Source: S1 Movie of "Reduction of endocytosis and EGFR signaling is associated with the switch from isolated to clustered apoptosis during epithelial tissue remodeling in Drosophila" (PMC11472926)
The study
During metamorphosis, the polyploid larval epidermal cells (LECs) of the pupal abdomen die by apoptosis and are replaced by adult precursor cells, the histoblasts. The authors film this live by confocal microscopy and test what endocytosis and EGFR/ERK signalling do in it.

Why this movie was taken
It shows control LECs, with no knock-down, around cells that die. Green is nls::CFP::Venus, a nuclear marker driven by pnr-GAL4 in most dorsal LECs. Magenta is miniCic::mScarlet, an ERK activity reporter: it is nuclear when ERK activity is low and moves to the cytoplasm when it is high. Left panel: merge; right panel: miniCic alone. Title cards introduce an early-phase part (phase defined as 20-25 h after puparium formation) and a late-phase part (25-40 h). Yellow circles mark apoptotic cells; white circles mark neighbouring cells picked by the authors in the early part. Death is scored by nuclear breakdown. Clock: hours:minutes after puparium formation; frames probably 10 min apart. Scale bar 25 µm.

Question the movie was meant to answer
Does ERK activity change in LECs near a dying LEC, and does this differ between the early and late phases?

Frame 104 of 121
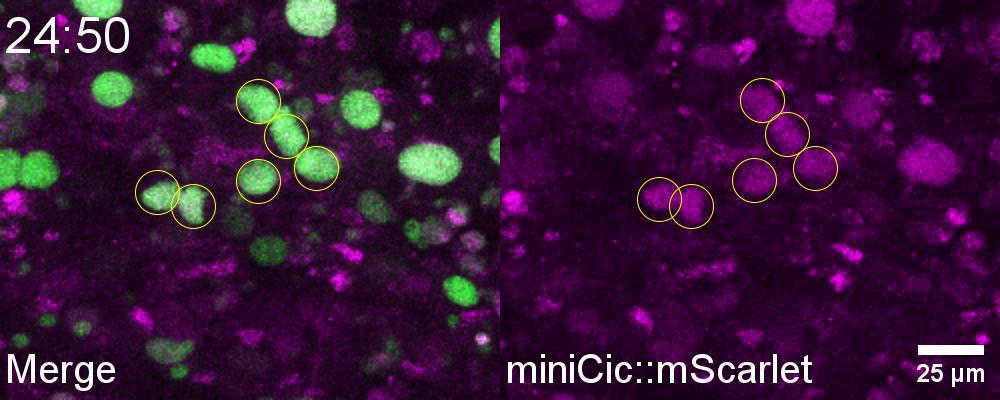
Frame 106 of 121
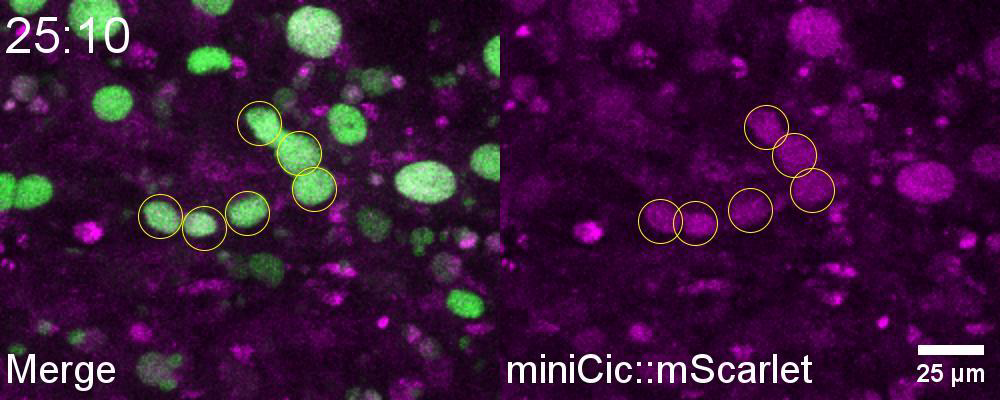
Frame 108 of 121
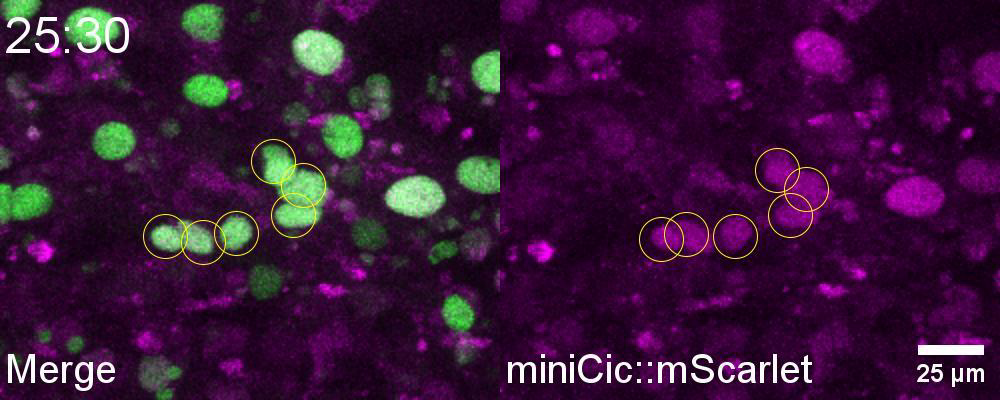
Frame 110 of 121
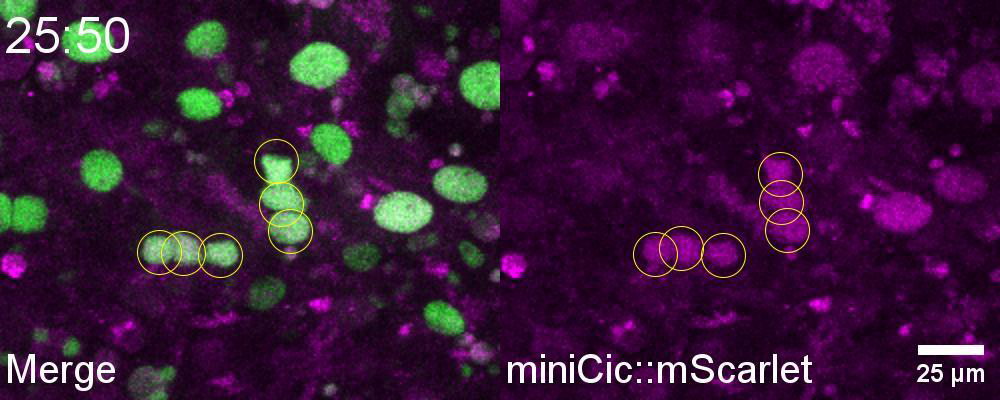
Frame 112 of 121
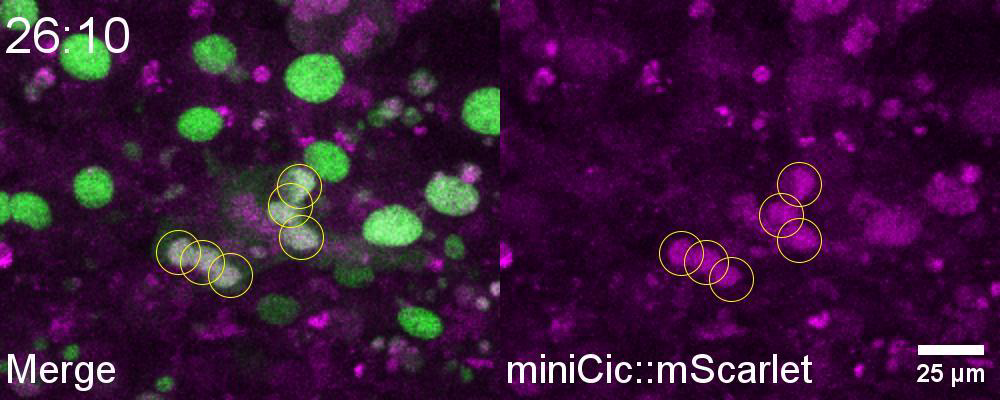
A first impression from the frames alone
The six 'clustered deaths' may be one multinucleate LEC or syncytium dying once. Frames: from 24:40 the six nuclei have similar moderate miniCic, while uncircled LECs differ widely. They slide past each other into two trios, leak nls::CFP::Venus within about 20 min (26:00-26:10) into a haze with no internal borders, rearrange inside it (frames 112-114), then collapse as a single contracting lobed mass. Established knowledge: larval epidermal cells can fuse into syncytia around wounds. Inference: shared cytoplasm would explain the matched ERK state, the free nuclear movement, the synchronous caspase-like leakage and the single retracting outline. Death clustering would then be partly a matter of counting nuclei as cells. Overlapping separate cells remain possible.

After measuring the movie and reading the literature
Some clustered cell deaths may share one cytoplasm
Six nuclei counted as six dying fly skin cells release their marker within about 20 minutes into what looks like one continuous patch, which could be one or two many-nucleus cells or several overlapping cells; no membrane marker was filmed here to decide.

First, what is missing. Whether six nuclei share one cytoplasm needs a membrane marker with a nuclear marker, or a traced cytoplasmic protein. Neither exists for this movie. In the one membrane-marked cluster the paper shows (EGFR RNAi, S5C Fig), internal lines persist at least until 1.5 h before completion, so that cluster is more than one cell, though nuclei per compartment are unmarked.

What is seen is as the first reader described. Six circled nuclei have nearly the same ERK-reporter level (SD 6-11, against 25-30 elsewhere), though they are neighbours picked because they die. They form two rows of three touching nuclei and lose nuclear marker within about 20 minutes while survivors keep theirs. The marker fills one patch between the rows with no visible internal line. In the early single death, by contrast, the haze is a halo round its own nucleus with sharp edges against living neighbours.

Is it one cell? Of three circled clusters in two movies, one is a clean fit: four of four shiTS nuclei dim in one frame step inside one smooth spindle that retracts as a body. One goes against it: EGFR RNAi deaths look staggered, by eye. This event is mixed. In S5A Fig, 3 of 9 clusters, by eye, turn into one smooth area.

The measurements against a single six-nucleus cell are these. The left row dims about one frame before the right. At 26:00 the haze is stronger by two of the right nuclei than by most of the left, and is roughly level in only four of six sectors at 26:20. Area per dying nucleus is ordinary. Two abutting cells with equal haze would show no border, and larval epidermal cells are known to ride over one another. Two trinucleate cells fit the lag better than one six-nucleus cell.

The paper draws what appears to be this event as linked separate cells and counts clusters from nuclear tracks. Its text does not consider fusion, nor did the passages found in two rebuttals. S4 Fig and the third rebuttal were not opened.

The nearest known work is wound-induced syncytia in the pupal notum (PMC13597085). Left as new would be larval epidermal syncytia without a wound that die as a unit. I give 50% that some of these six share cytoplasm, 30% that all do, and 45% to separate overlapping cells. Fusion, its cause, and how many clusters it would affect are untested; nothing here shows that the paper's early-to-late switch is a counting effect.

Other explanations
1) Separate LECs dying nearly together, with overlapping protrusions: about 45%. For: LECs crawl partly on top of neighbours (PMC3314956); equal hazes either side of a membrane would show no border; graded haze; one-frame lag between trios; ordinary area per nucleus; S5C borders (1 of 1 membrane-marked cluster). Against: close synchrony, and nuclei in contact at the margin of the haze.
2) Two trinucleate cells (part of the 50%): fits the lag and the early asymmetry better than one six-nucleus cell. Against: haze nearly level in four of six sectors by 26:20, which cannot exclude it.
3) Projection of one cell's haze over others, or a phagocyte in the centre: about 5%. All six nuclei dim, so it cannot explain the deaths. Focus loss is excluded because survivors keep their signal.
4) Selection by the authors: it lowers the weight of matched miniCic and of synchrony in every circled cluster, including shiTS.

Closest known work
PMC13597085 (opened, passages) is the nearest: wound-induced syncytia in Drosophila pupal notum; cytoplasmic GFP mixes before borders vanish, and it cites syncytia at larval and adult epidermal wounds (Wang et al. 2015 seen only as a citation). Same: epithelial syncytia in fly epidermis, read from protein spread. Differs: wounds, diploid notum. Left as new, if true: LEC syncytia in unwounded metamorphosis dying as one unit and being counted as clusters.
PMC3314956 (opened, passages): LEC overlap; supports the rival.
PMC7860123 (abstract only): wound-induced polyploid syncytium in adult epithelium.
PMC13615693 (abstract only): Hippo and LEC timing.
PMC11472926 (source, opened): the same events read as separate cells.

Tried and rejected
Absent internal borders as proof: rejected, two equal abutting hazes show none. Haze area as proof of a giant cell: rejected, ordinary per nucleus and threshold-dependent. Haze reach (51 and 33 um against 18 um): weak, since neighbours and protrusions are included. Matched miniCic as proof: rejected, selection and proximity. Fixed haze boxes were contaminated by passing nuclei, so shells around nuclei were used. Automated tracking in EGFR RNAi swaps nuclei, so its staggering rests partly on eye. First frame check failed on a missing module, redone. Literature searches on LEC or epidermal fusion found no LEC report; openly licensed papers only.

